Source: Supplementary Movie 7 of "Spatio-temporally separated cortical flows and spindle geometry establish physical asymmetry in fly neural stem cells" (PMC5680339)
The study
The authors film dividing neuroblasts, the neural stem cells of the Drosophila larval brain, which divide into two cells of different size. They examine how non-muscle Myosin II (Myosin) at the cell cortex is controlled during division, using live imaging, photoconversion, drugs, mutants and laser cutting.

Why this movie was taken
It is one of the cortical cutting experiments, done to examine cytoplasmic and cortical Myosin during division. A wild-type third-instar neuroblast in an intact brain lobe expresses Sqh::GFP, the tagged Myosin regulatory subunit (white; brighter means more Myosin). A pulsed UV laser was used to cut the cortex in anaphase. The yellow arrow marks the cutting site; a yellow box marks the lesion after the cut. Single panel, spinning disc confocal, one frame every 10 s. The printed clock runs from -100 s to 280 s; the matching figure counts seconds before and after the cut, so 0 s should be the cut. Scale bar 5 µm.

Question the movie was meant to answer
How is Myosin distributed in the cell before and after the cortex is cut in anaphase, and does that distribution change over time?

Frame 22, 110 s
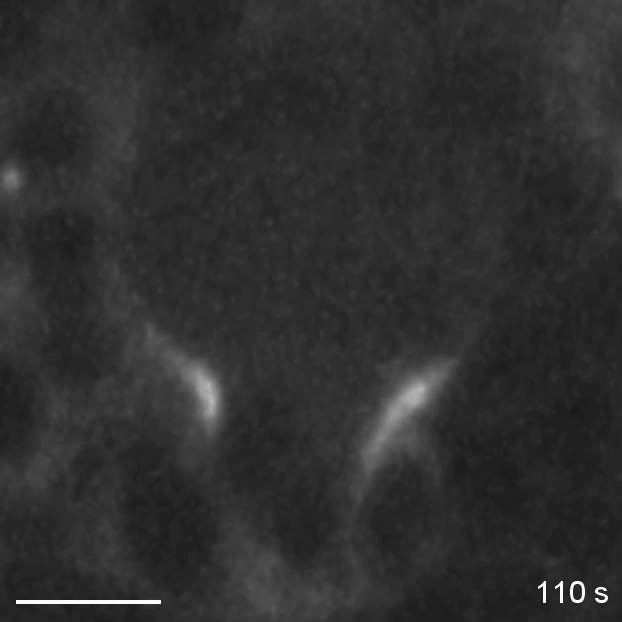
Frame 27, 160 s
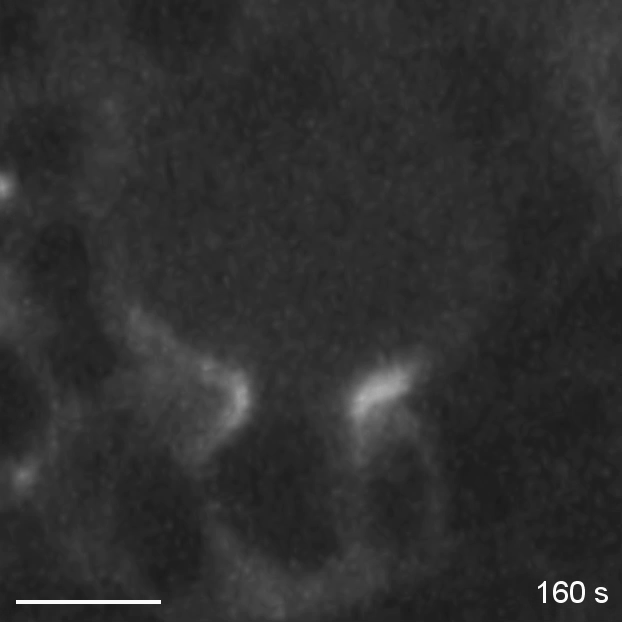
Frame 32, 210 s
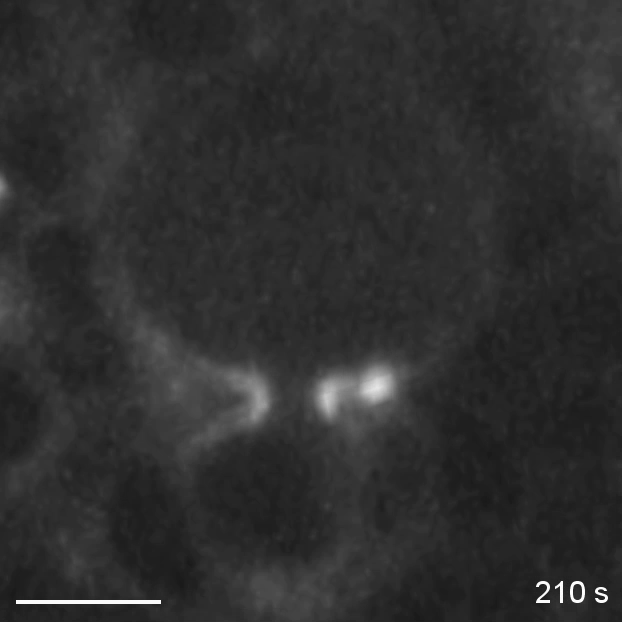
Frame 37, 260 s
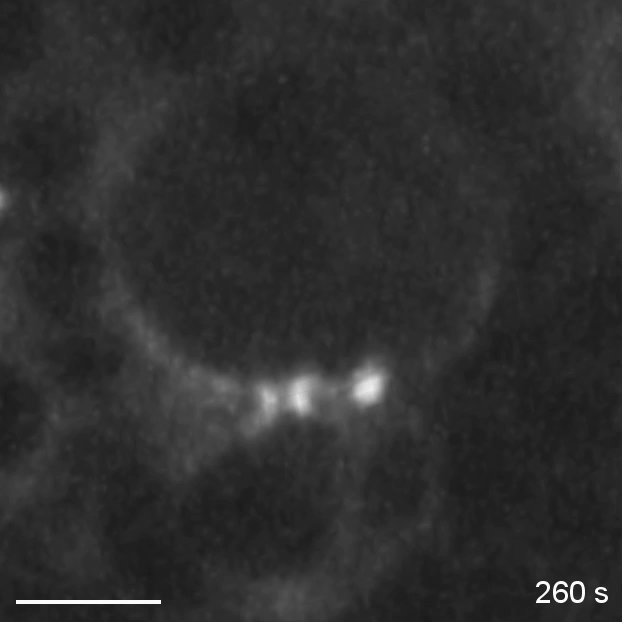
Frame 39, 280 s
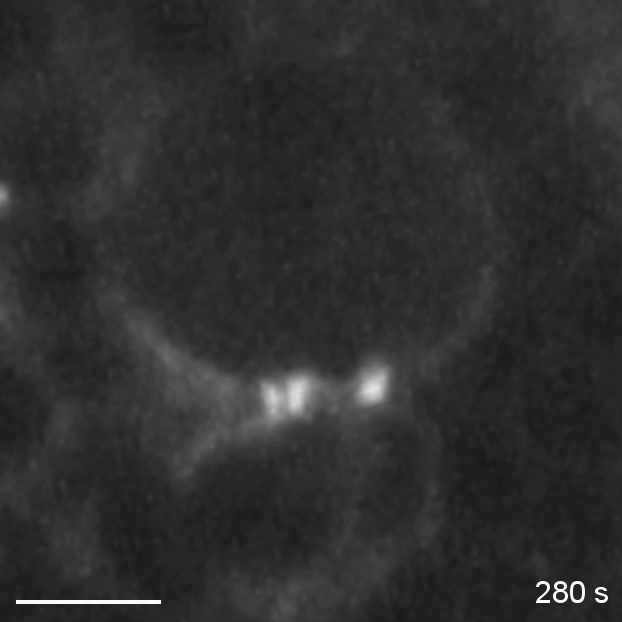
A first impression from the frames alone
The brightest late Myosin focus is not on the closing ring but stays at a probable multicellular corner. Seen: the compact patch splits around 190-200 s. The inner focus advances with the ring while the outer focus stays nearly still, stays bright to the end and remains linked by a faint line. It sits where the outline of an adjacent small cell, already visible at the corner during the collapse, meets the furrow. Inference: beyond ring material left behind, it could be a junction-like Myosin accumulation anchored to a neighbour, perhaps an older daughter, or a remnant of a former division bridge. An anchored structure could brake or steer ingression.

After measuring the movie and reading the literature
A bright Myosin spot the closing ring leaves
In the one laser-cut fly neural stem cell filmed to this stage, part of the Myosin band on one side stopped beside a small neighbouring cell and stayed there as a compact bright spot, while the closing ring moved about 1.7 micrometres further inward.

After the anaphase cut, cortical Myosin is lost and returns to the furrow, as the authors report. What is the brightest late spot on the uncut side? Everything here is one cell, one side, one plane, and the tests that would decide the cause (cell-specific label, membrane and midbody markers, 3D, recoil) cannot be run on this movie.

The observation holds. Until about 170 s the right flank is essentially one band; from 180 s two maxima are resolved. The inner one then moves about 1.7 µm inward and the opposite ring edge about 1.0 µm, while the outer one shifts about 0.2 µm and is the brightest peak from 170 s (scale). The image drifts by at most 0.4 px and the spot is not saturated. A bridge joins the two and dims from 156 to 94, with cytoplasm in the forties.

Several measurements limit the reading. Before the split the band had travelled about 1.4 µm inward although it already touched the neighbour. The right patch doubles in signal from 140 to 270 s, but after the split most of the gain is in the inner ring part; the outer focus is nearly flat (174k to 185k) and its area shrinks, so it compacts more than it grows. It lies on the upper edge of the small neighbour, somewhat outside the apparent three-cell corner.

An old division remnant is unlikely: in Movie 8 a basal punctum of unknown identity stays bright (206-243) during the collapse, while here the corner is a diffuse 74-81 and the focus appears later. The view changes at the cut, so an out-of-plane remnant is not fully excluded.

The best reading is that part of the dividing cell's furrow band was left behind and compacted. That the neighbour holds it is an inference at about 20%. A fold or tilt of the furrow, or Myosin in the neighbour, remain open. Braking has no support: the ring edge on this side travels further than the other.

It repeats in 0 of 5 other movies, of which only 2 follow full closure, neither with total Myosin in a normal cell. The uncut cell in Fig. 1a has a one-sided trailing band without an isolated spot, so the cut itself could contribute.

The figure of this cell stops at 150 s, before the split, and the passages read do not mention it. The nearest known result is Myosin efflux, in which patches leave the neuroblast ring and move poleward; here one patch stays. This is a small, unreplicated variant. Neuroblast-only Myosin in 3D with a membrane marker, in uncut cells with and without a touching neighbour, would decide it.

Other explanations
1. Geometry, about 17%: a tilted or non-circular ring, or a cortical fold, cut twice by one section. For: single plane, changing shape, rising patch signal that could enter from other planes. Against: the left and inner-right spots already account for a closing ring, and the third keeps still while they approach (a check kymograph). A fold stays possible.
2. Myosin or junction response in the neighbour itself, about 13%. For: location on its edge. Against: arises continuously from the dividing cell's band; the rest of the neighbour's outline stays dim; outer amount nearly flat after the split. Not excluded.
3. Remnant or midbody of an earlier division, about 7%. For: Movie 8 has a bright basal punctum of unknown identity before the cut (n = 1), and Movie 1 a separate spot beside the closing ring. Against: Movie 8's punctum stays at 206-243 through the collapse, this corner is 74-81 and the focus forms later. Caution: the view changes at the cut in Movie 7, and Movie 8's punctum vanishes at a later view change, so an out-of-plane remnant is possible.
4. Drift, saturation or display artefact alone, about 3%: drift at most 0.4 px, no saturation in the frames checked.

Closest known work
Nearest: PMC5569077 (opened, passages): larval neuroblasts with Sqh::GFP; at mid-closure discrete Myosin patches are extruded from the ring and move poleward, and cortical Myosin then disassembles except at the midbody. Same: Myosin leaving the closing ring in the same cell type. Left as new: a single compact patch that stays put for about 100 s beside a neighbour, in 1 cut cell.
PMC10238489 (opened, passages): Pebble isoforms control that efflux and furrow position; no fixed contact-associated focus in the passages returned.
PMC6138640 (opened): the last-born daughter interface carries a midbody, Septin2, F-actin and actin regulators; the midbody is inherited by the daughter in 34 of 51 cycles. Makes an old mark plausible but does not describe this focus.
PMC5680339: the source, opened by passages.
Neighbour Myosin responses in epithelial cytokinesis (from memory; Founounou 2013 appears only as a reference in PMC6138640) were not opened and two searches did not return them (also 34): leads only.

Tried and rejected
Drift and saturation were tested and rejected. A split of a fixed amount is disfavoured because the patch total doubles, but most of the post-split gain is in the inner ring part, so growth of the outer focus was tried and not supported. A pre-existing remnant in this plane was tested against Movie 8's persistent punctum and disfavoured. Automatic tracking of the neighbour's centre failed (minimum ran to the box edge) and is not used. One script crashed part way; only its kymograph and profiles are used. In a check the leading-edge criterion changes at 230 s, so distances come from peaks in a check. Braking was looked for and no sign found.

